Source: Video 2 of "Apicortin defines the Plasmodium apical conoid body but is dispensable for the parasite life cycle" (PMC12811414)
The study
Apicortin is a microtubule-associated protein with a doublecortin domain and a partial TPPP domain. The authors tag it with GFP to find where it is in the parasite, and delete its gene to test what it does through the life cycle, including the stages in the mosquito.

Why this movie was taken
It is part of the phenotyping of the deletion line, ΔPbApicortin; a matching movie (Video 1) shows the parental WT-GFP line. Ookinetes, the elongated, banana-shaped invasive stage, were grown in culture for 24 h, mixed with an equal volume of Matrigel, and filmed under a coverslip with a 63x objective. The image is one differential interference contrast (DIC) panel in grey; no fluorescent marker is shown. The methods state one frame every 5 s for 100 cycles, but this file has 24 frames, so its real interval and duration are unsure. No clock is printed; the length of the white scale bar is not stated for this movie.

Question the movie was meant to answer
Do ookinetes without Apicortin move through Matrigel, and if so, how?

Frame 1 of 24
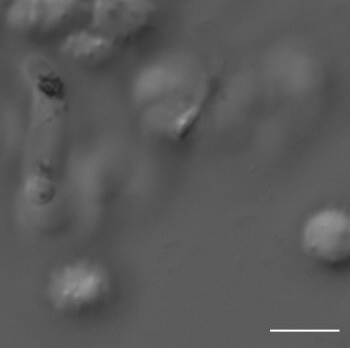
The elongated cell beside the blurred, rounded cells is probably the ΔPbApicortin ookinete under test, lying almost straight in the Matrigel. A *Plasmodium* ookinete develops from a fertilised zygote and must cross the mosquito midgut wall before it can become an oocyst. From other work, it glides without changing shape much: adhesins such as CTRP, secreted at the apical end, grip the surroundings, and actin and myosin A beneath the plasma membrane pull them rearward. Subpellicular microtubules, fanning back from the apical ring, stiffen the cell and help set its curvature and the often corkscrew-like path it takes through a gel. A microtubule-associated protein such as Apicortin could plausibly affect that skeleton or the apical end, so the test is whether the mutant advances, and whether it turns as it does so.

This cell has kept an elongated form, suggesting that loss of Apicortin did not block elongation here. Its dark granules are most likely haemozoin, carried over from the blood-stage gametocyte; they cluster near one end, with smaller deposits along the body, and will serve as natural markers of rotation. A rounded body sits at the other end, perhaps part of the parasite or an overlapping cell. One frame cannot show which end is apical, or whether the cell is moving.

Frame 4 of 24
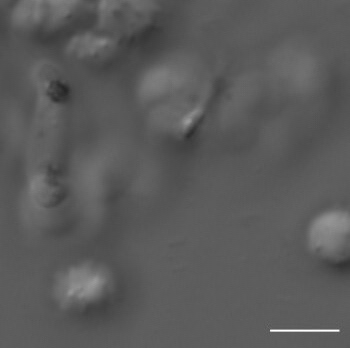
The ΔPbApicortin ookinete is active and is probably rolling about its long axis, with little net advance so far. Its haemozoin markers change from frame to frame: the irregular main cluster rounds into a compact clump, the small granules beside it shift across the body and toward the opposite end, and dark deposits in the rounded end rearrange into an arc. The neighbouring cells all slide together by almost the same amount, so the ookinete's sideways displacement is mostly drift of the sample. After allowing for that, the main cluster has moved only slightly toward the rounded end.

Rolling is what helical gliding would produce, if myosin A pulls adhesins rearward along a path that winds around the microtubule-stiffened body. Granules shifting within the cytoplasm, or a change of focus or tilt, could explain part of this. The rounded body keeps pace with the ookinete while its deposits change, which favours it being part of the parasite. The leading end is still unclear.

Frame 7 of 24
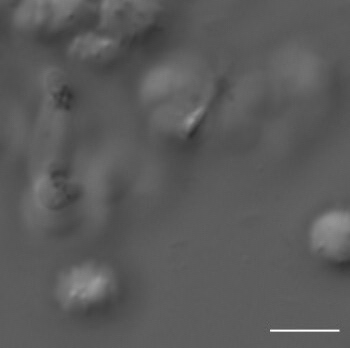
The ΔPbApicortin ookinete keeps turning, and its rounded end now puts out a lobe on one flank. Over these three frames the lobe projects farther sideways each time, gaining about a quarter of a body width after the drift shared by neighbouring cells is removed. The narrow end's haemozoin cluster creeps toward the rounded end by about half that distance, and the far side of the rounded end hardly moves. Two readings fit. A bent end that had pointed along the viewing axis may be rolling into profile, or the front of the parasite may be starting to glide out sideways while the rear follows. In the second case the lobe leads, but the steps are too small to settle polarity.

The main cluster opens from a compact clump into a looser ring of granules, and the deposits at the rounded end spread into the base of the lobe. Changes at both ends fit a whole cell rolling better than local cytoplasmic streaming. A faint mid-body granule shifts from one side to the other and back, or different granules come into focus, so the direction and rate of rotation remain unclear.

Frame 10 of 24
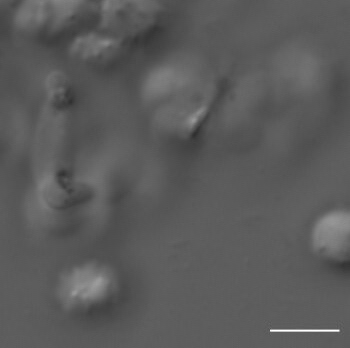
The ΔPbApicortin ookinete keeps extending the lobe sideways, by about another quarter of a body width, while its narrow end and haemozoin cluster creep only slightly toward it. The bulk of the body stays nearly in place against the neighbouring cells. A bent front rolling into profile would explain most of this imbalance. Slow gliding with the lobe in the lead could explain the rest, because both ends move in the order expected for a cell starting around a corner. Active bending or outgrowth of the lobe is also possible.

The haemozoin supports rotation: deposits near the rounded end gather from a broad arc into a short hooked chain at the base of the lobe, as the cluster near the narrow end changes from an open ring to a denser patch. The narrow tip also becomes sharper, so tilt or focus contributes.

The rear has slowed rather than reversed, so the lobe remains the likelier leading end. Motor activity may at this point be turning the cell more than propelling it.

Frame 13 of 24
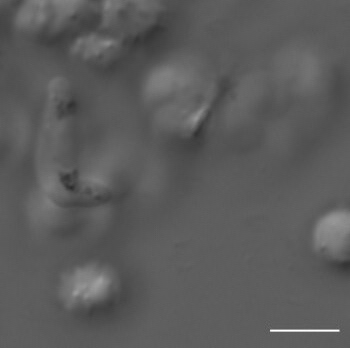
The ΔPbApicortin ookinete is now probably gliding forward around a bend, with the lobed end leading. Well beyond the slight drift of its neighbours, the lobe lengthens sideways in each frame, while the narrow end and its haemozoin cluster move toward the bend, now clearly faster than before. The bend itself hardly shifts, and small granules separate from the chain there and appear progressively farther along the lobe. Rear and front moving together around a nearly fixed corner fit a cell following a curved path through the gel better than outgrowth of a lobe.

The front gains more ground than the rear, so part of its lengthening is probably still rotation into profile; the reshaping haemozoin clusters fit continued rolling. The rounded end now looks like the bend of a curved parasite, and the narrow end like its rear. If so, the lobe carries the apical end, and actomyosin traction still works without Apicortin, at least in this cell.

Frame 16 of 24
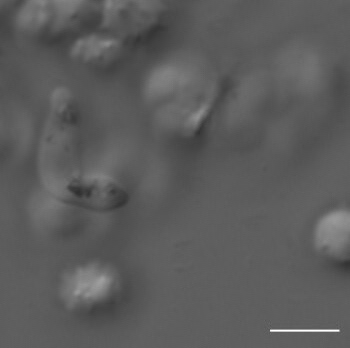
The ΔPbApicortin ookinete keeps gliding lobe-first around the bend, and the case for true translocation is now stronger. In each frame the front reaches farther into the gel while the rear end and its haemozoin cluster draw toward the corner, so the front arm lengthens as the rear arm shortens. The haemozoin at the bend goes with them: its upright hook shifts into the front arm and flattens along it, as expected if the whole cell is passing round the corner. Neighbouring cells barely drift, so actomyosin traction is the likely driver.

The front still gains somewhat more than the rear, and it broadens and shows a crisper margin, so some rotation or tilt into focus probably continues. Granules appearing mid-body fit rolling too. The rear tip now looks like a knob set off by a slight neck, perhaps local deformation or a tilted view. The subpellicular skeleton evidently permits a sharp bend here, but without the parental movie that cannot be attributed to losing Apicortin.

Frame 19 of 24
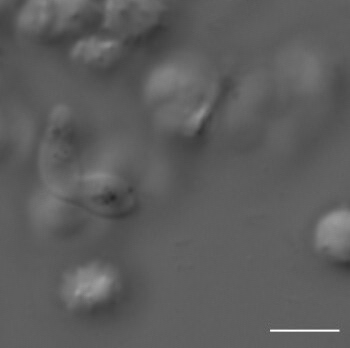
The ΔPbApicortin ookinete continues to glide lobe-first around the bend, and its body is passing through a corner that stays nearly fixed. The rear knob moves toward the bend in every frame, shortening the rear arm, while neighbouring cells hardly shift. The balance has reversed: the rear now gains more ground than the visible front margin. The front haemozoin cluster also outpaces that margin, leaving the bend and closing on the front end. The front arm looks broader, rounder and softer-edged, so it is probably tilting along the viewing axis, as a helical path through the gel would require, although some widening of the cell is possible.

Rolling accompanies the advance: the rear haemozoin crosses from the inner toward the outer flank as the front chain tightens into a compact clump. Actomyosin traction is thus probably producing rotation and translocation together without Apicortin. The rear knob persists as the cell rolls, which favours a real feature of its shape over a tilted view.

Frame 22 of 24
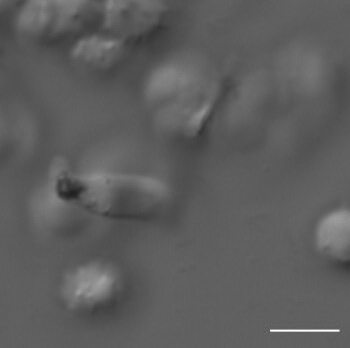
The ΔPbApicortin ookinete suddenly speeds up and brings nearly all of its body around the bend, so this cell clearly translocates without Apicortin. The rear knob covers about three times the distance it did over the previous three frames, and its haemozoin reaches the corner. The front pushes farther into the gel and neighbouring cells stay almost still. The rear gains about twice as much as the visible front, whose soft tip suggests that it is heading out of the focal plane. The front arm has lengthened again, which argues that its earlier rounding was mostly tilt rather than lasting widening. The burst could mean that resistance at the bend has eased or that traction has strengthened; neither force is visible.

Rolling or tilting continues: the front haemozoin clump blurs and disappears from view, while small granules pass the corner and line up along one flank. The rear haemozoin packs into a dense ring-like clump at the corner, partly through sharper focus. The body is also narrow there. It may be squeezing through a tight spot in the Matrigel, though the gel's fibres cannot be seen, or this may simply be its tapering rear.

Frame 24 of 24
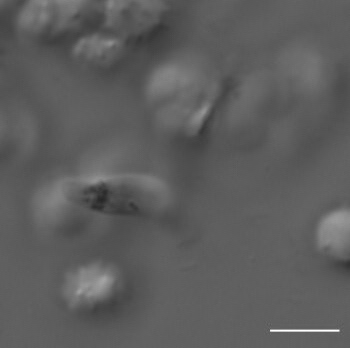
The ΔPbApicortin ookinete has pulled its rear end through the bend and now lies almost straight along its new path. The rear haemozoin and the small granules ahead of it advance by nearly the same distance, while neighbouring cells stay put, which fits whole-cell gliding better than cytoplasmic streaming. The visible front margin barely moves, so the front is probably angling out of the focal plane, as a helical path would require.

The rear knob swings into line and its neck is lost in a soft, tapered tip. The haemozoin-free tip stays about half a body width long, as it was before the turn, and the knob was plain well before it reached the corner. A squeeze there therefore did not create it; its fading is probably a change of tilt or focus, though some local deformation is possible. The haemozoin loosens from a dense clump into a broader cluster, then a crosswise band, consistent with release from a tight spot, continued rolling, or both.

This cell can therefore glide, turn and flex without Apicortin, so its actomyosin motor is probably working. Whether its speed or path is normal needs the WT-GFP movie and more cells.

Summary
A *Plasmodium* ookinete glides when actin and myosin A beneath its membrane pull surface adhesins rearward, while subpellicular microtubules stiffen and shape the body. Frame number is the only sure time here; the movie lasts about 115 s only if the 5 s interval applies to this file.

In frames 1–10, the ΔPbApicortin ookinete probably rolled while starting a slow turn. Its haemozoin clusters kept rearranging, a lobe emerged on the flank of its rounded end from about frame 5, and the rear haemozoin crept toward it by about a fifth of the scale bar, once drift shared with neighbours is removed. By frame 13 the lobe was a front arm around a sharp bend. Through frame 19 this arm reached farther into the gel while the rear arm shortened and the bend stayed nearly fixed. The rear then sped up about threefold. By frame 24 it had passed the bend and the body lay almost straight on its new path, roughly perpendicular to the first. The rear tip had covered most of a body length. The front probably angled out of focus, so its true advance is uncertain.

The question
The movie answers this partly. It shows clearly that this ookinete moves through Matrigel without Apicortin: its rear end and haemozoin travel to and around the bend, slowly at first and fast after frame 19, while neighbouring cells stay almost still. It moves lobe-first, following a sharply curved path and flexing as it goes. Rolling is probable from the haemozoin changes, but one focal plane cannot exclude tilt or granule movement, and no full helical turn is resolved.

In the parental movie, a smoothly curved ookinete glides with its broad end leading and its thin end trailing, and circles back to its starting pose in about 40 frames. The mutant likewise trails its narrow end, so its leading end is presumably apical. Its fastest steps, about a quarter of the scale bar per frame, fall within the parental range, but its average is lower. That comparison assumes equal intervals and scale bars, uses flat projections, and rests on one cell per line. Normal speed, path and frequency of movement remain untested.

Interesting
1. The rear speeds up late. Its tip moves little from frame 7 to 13, more by 19, and about three times as far again by 24. The parental cell is also uneven: it slows while its body passes a red cell, then speeds up again. Slow-then-fast gliding is therefore not by itself a mutant trait. The mutant may have been held at the bend and released, or traction may have strengthened. I am fairly sure of the acceleration, not the cause. Three-dimensional tracking with traction measurements in many cells of both lines would test it.

2. The mutant bends sharply at a fixed place and lies almost straight before and after, whereas the parental cell stays a smooth crescent wherever it is clear of the red cell. A gel pore or fixed adhesion could impose the mutant's bend. In other work, ookinetes lacking the microtubule-anchoring protein APR2 lose their crescent shape and glide slowly (PMC9719560), and those lacking the alveolin IMC1h deform and move on straighter paths (PMC3402405). A link to Apicortin is only a guess. Measuring resting curvature, and bending in microchannels of set width, in both lines with labelled microtubules would test it.

3. Probable rolling accompanies very slow advance before the faster gliding, so rotation and translocation may be partly separable, perhaps because adhesions near the front engage late. Stationary rotation has been reported as a separate ookinete behaviour (cited in PMC4286792). My confidence is low, since movement along the viewing axis could be hidden. Fast volumetric imaging of a surface mark, with and without an actin inhibitor, would test it.

